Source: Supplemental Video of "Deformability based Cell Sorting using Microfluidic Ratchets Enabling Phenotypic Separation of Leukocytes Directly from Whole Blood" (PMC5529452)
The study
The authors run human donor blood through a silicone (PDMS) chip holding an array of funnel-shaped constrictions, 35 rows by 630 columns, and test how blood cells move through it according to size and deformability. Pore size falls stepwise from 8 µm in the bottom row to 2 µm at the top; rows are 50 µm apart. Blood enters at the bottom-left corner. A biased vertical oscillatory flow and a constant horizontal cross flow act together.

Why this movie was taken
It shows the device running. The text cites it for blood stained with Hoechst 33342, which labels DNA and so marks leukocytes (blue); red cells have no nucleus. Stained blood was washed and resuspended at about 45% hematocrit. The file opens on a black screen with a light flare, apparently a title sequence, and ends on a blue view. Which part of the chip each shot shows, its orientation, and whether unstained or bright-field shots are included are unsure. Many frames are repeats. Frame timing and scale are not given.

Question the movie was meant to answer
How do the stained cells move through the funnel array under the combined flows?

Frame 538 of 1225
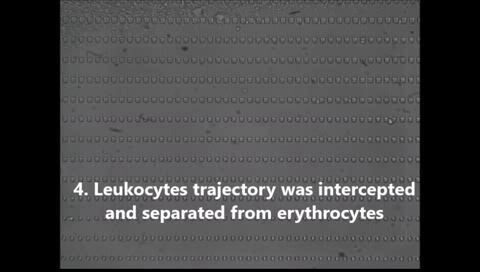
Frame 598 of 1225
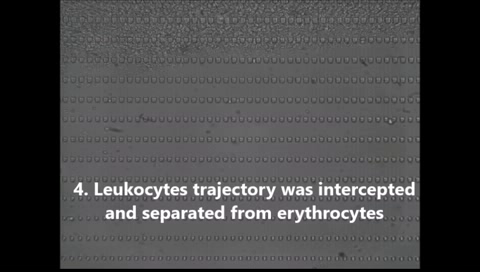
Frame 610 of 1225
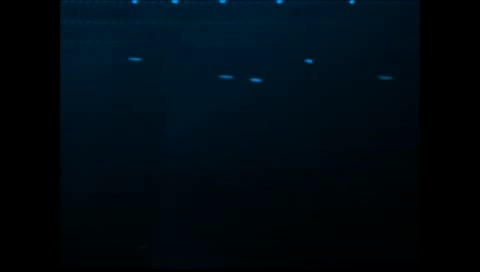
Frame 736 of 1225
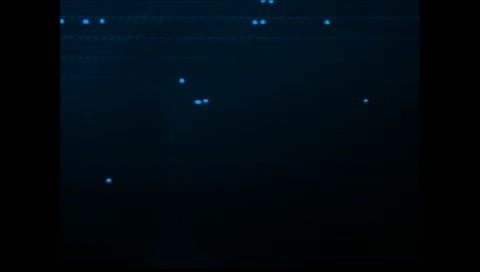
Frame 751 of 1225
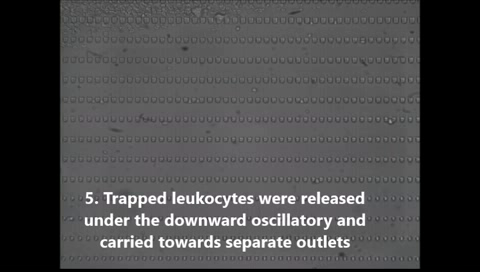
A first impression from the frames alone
Leukocytes in lower, wider rows seem to be released before those in upper, narrower rows. In two separate views (610 and 703), nuclei along an upper shared row are compact and level with the pore line. Three to four rows below, nuclei are already downward-tilted streaks lying well into the gap between rows. In 703 the faint pore line runs through the upper nuclei. This refines my note that all cells left together. If cells at narrow pores let go later, each cell's useful drift time per cycle would depend on how tightly it is wedged, so recoil out of a pore as well as entry would shape the sorting. This is inference: slow shape recovery, membrane-wall friction or brief adhesion could each delay release. Uneven flow between rows could also do it.

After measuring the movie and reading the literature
"Late-releasing" blood cells had already been released
White blood cells that looked still stuck in the upper pores during downward flow had already left and reached the row below, and in the one stroke where upper and distant lower rows can be compared all ten tracked nuclei began to move in the same frame step.

What could not be tested comes first: only every third frame is kept, no beads show the flow in each row, and the pore size of each row in this view is unknown.

The chip pushes blood cells upward against rows of tapering pores, then briefly reverses. Leukocytes too large for a pore stop beneath it and are freed at reversal. The first reader saw, in frames 610 and 703, compact nuclei on an upper pore line and tilted streaks a few rows lower, and proposed that cells in narrower upper pores let go later.

The appearance is real, with one compact lower nucleus in each frame. The neighbouring frames change its meaning. In the first stroke no nucleus is on the top line in 604 and five are there in 607: 5 of 5 came down from above the view. Two then rest and three still slide along the row. Their release is not seen, so this stroke says nothing about timing.

The second stroke does. Ten nuclei are held, seven upper and three lower; 10 of 10 first move down in 688, the upper ones by as much or more. Seven of them had been still to within 0.09 px; three had only just settled. In 703 five of five nuclei on the upper shared row lie within 0.7 px of the next pore line, while three of three lower streaks are 3-4 px short of theirs. Three of the six upper tracks can be followed all the way; the rest merge or leave the view. In a third stroke two of two held nuclei, in adjacent rows, start together. So the upper nuclei are compact because they have arrived, not because they have yet to leave. That the taper blocks them from above is inference.

The view also slides 17.7 px during 652-664 and again over 697-709, which adds tilt to streaks in 703; positions were therefore measured from the pore lines.

Against a simple picture, one lower nucleus had barely moved sideways by 691, and gap below the pore went with sideways shift (rho 0.73, 9 tracks). This is weak: upper tracks alone give p=0.33, and removing that nucleus gives p=0.10. The upper cells' small lead could be uneven flow.

The paper states that trapped cells are released with each reverse flow and oscillate between two rows, and that one second down frees them. Figures 3-7 and S1 show no timing. The nearest other paper opened, an oscillating sieve, measures receding particles but not release by row. The claimed delay is not seen at this frame step, and what is seen is the device working as described.

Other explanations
1) Later release from upper pores (about 4%, only as a lag under one frame step or in strokes not shown). FOR: still-frame look. AGAINST: 0 of 7 upper nuclei start later than the 3 lower ones in stroke B; the upper move at least as far (1.26 vs 0.50 px at 688, p=0.02, post hoc, 6 vs 3 tracks, not independent).
2) Flow faster or reversing earlier in upper rows (about 30% as a small addition). FOR: that same sign. AGAINST: about 1 px; both groups start in 688; no beads.
3) Depth of wedging sets sideways escape (about 20% as an addition). FOR: 1 nucleus of 10 (x=222, lower group, 2.4 px below its line) shifted 0.9 px sideways by 691; gap against shift rho 0.73, p=0.025, 9 tracks. AGAINST: upper tracks alone rho 0.49, p=0.33; without that nucleus rho 0.62, p=0.10; a 1 px error in the extrapolated upper row gives p=0.05. It had been held for only two kept frames and still moved down 2.5 px.
4) Stage motion: real in 703, absent in 610; cannot cause the arrest, since positions were taken relative to the pore lines.
5) Adhesion: no hold after reversal in 10 of 10; the suspension contained Pluronic F-127. Not tested directly.

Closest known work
PMC5529452 (source, opened): same device and movie; trapping, release on each reverse flow and oscillation between two rows are the same; no per-cell timing is given.
PMC4873827 (nearest other paper; passages opened): pillar filter with oscillated fluid; particles blocked by pillars recede on backward flow and their amplitude is measured; one pore size per filter, 70-230 Hz, no release timing by row.
PMC10366299 (not opened, abstract start): simulated transit of a cancer cell through a constriction, not release on reversal.
Earlier ratchet papers cited by the source were not found in searches and not read. Left as new: nothing established.

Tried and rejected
No other movie exists. Chip motion shifts heights and tilts streaks in 703, but the result stands relative to the pore lines. A comb fit of row spacing was unstable between clips (20.0-21.95 px), so lower rows use measured line peaks (19.1, 40.0, 59.9); the row at 80.2 and the one above the view are extrapolated, good to about 0.5-1 px. Automatic linking agreed with the hand links for 69, 150, 222 upper (to 703) and the three lower nuclei until they crossed others or left the view, but failed on the merging pair and on 359/384. Bright-field shots gave no per-cell release times. The wedging correlation was tested by leave-one-out and within group and is weak.

